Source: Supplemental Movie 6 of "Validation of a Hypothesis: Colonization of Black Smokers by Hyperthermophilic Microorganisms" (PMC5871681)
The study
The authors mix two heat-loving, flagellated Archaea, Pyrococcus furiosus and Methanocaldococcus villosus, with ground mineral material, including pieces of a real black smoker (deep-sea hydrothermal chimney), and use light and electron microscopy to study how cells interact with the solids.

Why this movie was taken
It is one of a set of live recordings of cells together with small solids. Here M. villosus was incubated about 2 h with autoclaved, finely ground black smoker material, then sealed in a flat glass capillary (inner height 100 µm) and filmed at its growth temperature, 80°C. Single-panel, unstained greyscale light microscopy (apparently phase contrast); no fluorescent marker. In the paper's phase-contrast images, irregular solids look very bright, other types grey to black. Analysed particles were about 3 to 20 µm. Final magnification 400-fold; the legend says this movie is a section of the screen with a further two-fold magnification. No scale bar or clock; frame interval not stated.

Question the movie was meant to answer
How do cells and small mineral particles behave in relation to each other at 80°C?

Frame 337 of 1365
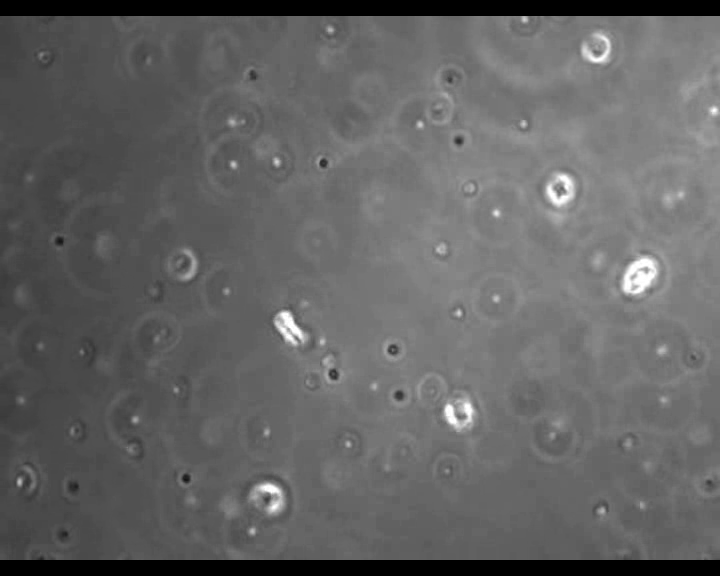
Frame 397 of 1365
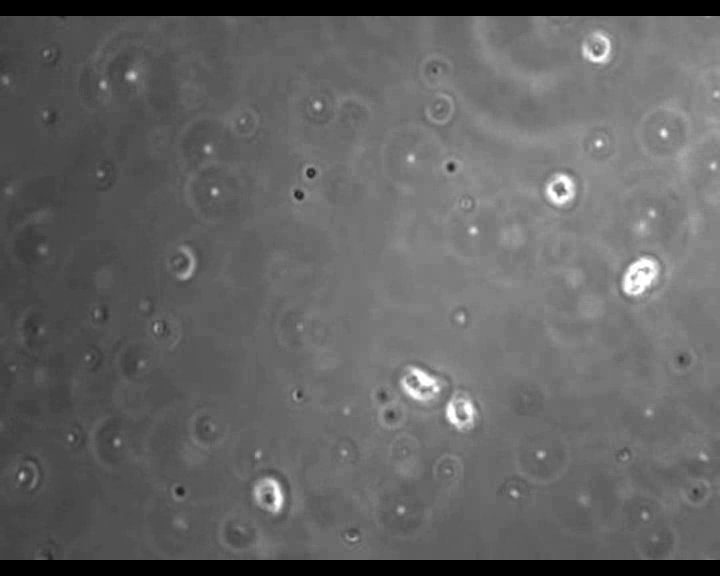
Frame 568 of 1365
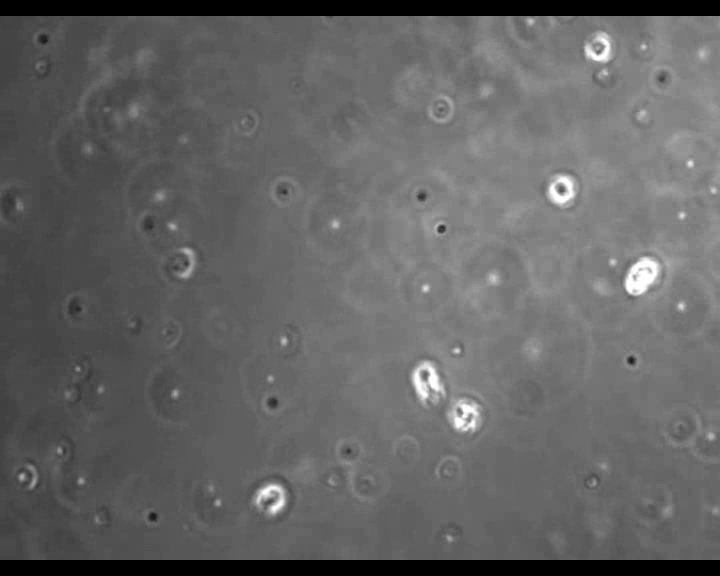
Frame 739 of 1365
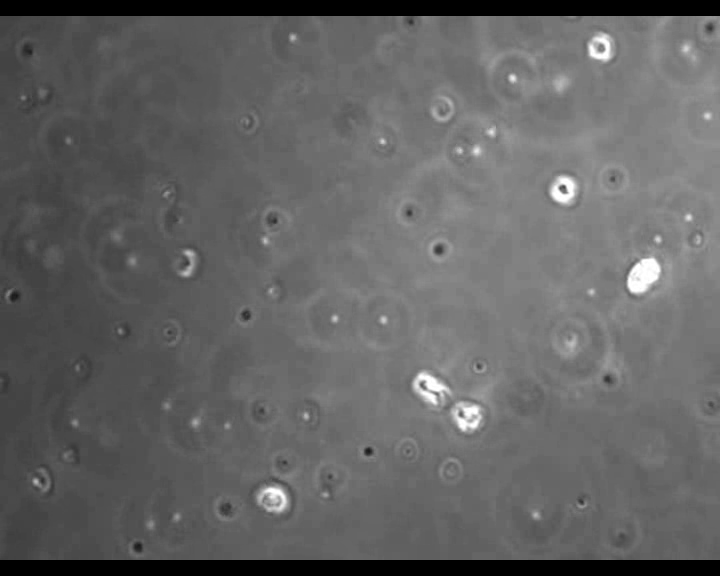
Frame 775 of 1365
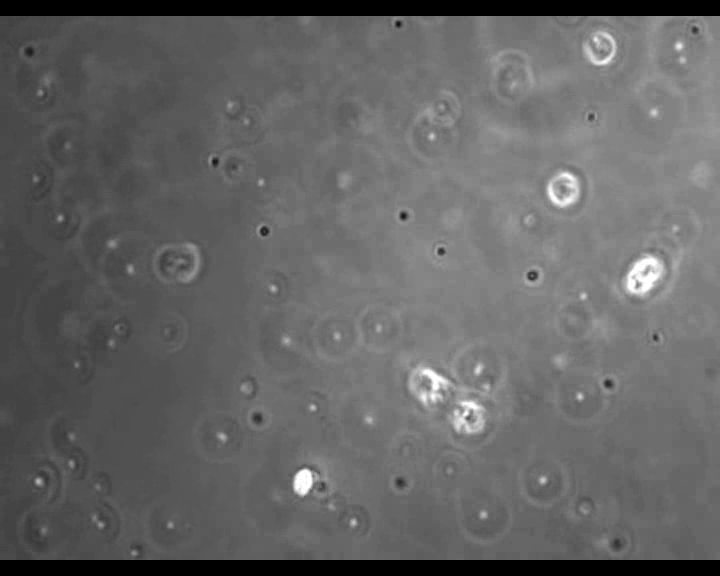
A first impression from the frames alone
In-plane grain runs share a rough heading, against the early drift of the small bodies. Seen: the early loose grain (about 250-301), the central grain (319-388), the freed lower-left grain (757-823) and the later traveller (947-1108 and 1243-1363) all advance with a component toward the side of the field where the largest grain sits. Early in-focus dark bodies creep the other way. The one clear run back is the lower-left grain after it has become a large set of rings, so it was then at another depth. My notes stressed that grains head different ways, but direction may depend on depth. Inference: a return-flow layer in the sealed capillary, rolling down a slightly tilted glass, or wall shear could give a shared heading and tumbling without cells. Alternatively, cells push grains that are biased by one of these. This is the strongest non-biological challenge to cell-driven transport here.

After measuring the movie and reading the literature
Four mineral grains share a rough heading
In one movie at 80°C, four loose mineral grains picked out beforehand travelled roughly rightward, and the two fastest ran across, not along, the slow drift of the small bodies around them; what pushed the grains was not tested.

The decisive tests for what moves the grains (killed cells, beads at grain depth, turning the capillary) cannot be made from these files, and I followed attachment of a cell through none of the four runs. Cause is therefore untested.

What is seen is narrower than the title suggests. All four named grains travel roughly rightward: 16, 25, -7 and 39° below horizontal. They were chosen after viewing; random headings would be this tight with p=0.007, but with the other two moving grains p=0.11. Within runs, 38 of 41 mobile windows have a down-right component.

The drift half needs correcting. Early small bodies go down-left in every focus class (130 of 137 mobile pieces, frames 1-270), not only dark in-focus ones, and this fades. In the two fastest runs most tracks cross the grain heading (51/79, 54/73) rather than oppose it (25/79, 12/73), and no tracked body reaches a fifth of the grain's speed along it. Simple carriage by the water seen there does not explain these two runs. It is less clear later: 22/102 and 36/108 tracks lie within 45° of the lower-left and late grains, though the fastest of them still moved at about a third of the grain's speed. Movie 4, deliberately leaking, streams along the same diagonal, so the drift is probably residual flow along the capillary (inference).

A return-flow layer is poorly supported in frames 1-540 (8 of 239 mobile pieces rightward), but unseen depths remain. Tilt or another sideways bias stays open: two Movie 7 grains head 27° and 15°, although drift there explains part. Against pure rolling are one halt, one initial reversal, the speed range, and three grains whose rings grow. Focus was changed around frames 766-860, so part of the lower-left grain's defocus is not lift.

The authors' account, that cells move grains, remains my first choice at about 55%. Runs are nearly ballistic with interruptions like those of bacteria-driven beads (PMC5604384), and dark bodies sit beside grains. Proximity is not propulsion.

The paper already reports grain movement and says it has no hard data for the mechanism. Figures 1 to 3 plot no motion, and I found no heading or drift comparison in the passages read. What is added is a modest flow check on a published claim.

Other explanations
Rolling or tilt, alone or biasing cell-loosened grains (about 22%): for, 4/4 grains and 38/41 windows have a down-right component, and Movie 7 residuals after subtracting drift point 115° and 59°. Against, one 45-frame halt, one initial reversal, a fourfold speed range, and 3 grains with growing rings. Untested without rotation.
Return-flow layer (about 8%): against, rightward pieces are 4/137 and 4/102 in frames 1-540 and grains cross rather than oppose the drift. For, from frame 541 on rightward pieces are common (41/120, 28/83, 25/53), though slow; unsampled depths remain and ring size is an unsigned depth proxy.
Wall shear (about 3%): should drag grains with the drift; the two fast runs do not follow it.
Local thermal or chemical flow round a grain (about 10%): could move or lift single grains; untested, no temperature map.
Brownian motion or stage drift (about 2%): ballistic exponents argue against the first; stuck grains shift only about 5-19 px in the whole movie.

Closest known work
Nearest: PMC5871681 (opened), the source paper: same movie, same claim that cells move grains. New here is only the measured heading and its comparison with small-body drift.
PMC5604384 (opened, passages): 2.2 µm beads with 1-3 E. coli, ballistic at short times with abrupt reorientations; similar motion, but bacteria, manufactured beads and 3D tracking.
PMC4307647 (opened, passages): archaellum review citing 400-500 body lengths/s; no cargo.
PMC9069135 (not opened; abstract): high-temperature bacterial motility, no minerals mentioned. Herzog and Wirth 2012 not opened.

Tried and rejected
A check blob tracking mixed rings and cells; grains were tracked separately. First early-grain seed in a check failed and was reseeded at frame 241. Cross-correlation kept only for the two fast runs; a weak off-centre bump in unmasked maps was judged by eye, so it is not a measured positive control. Ring fits of the lower-left grain after about frame 1135 (score <3) and late fits of the upper-right grain (score about 2) are weak. No conversion to µm/s: no scale or clock. Attachment not scored.

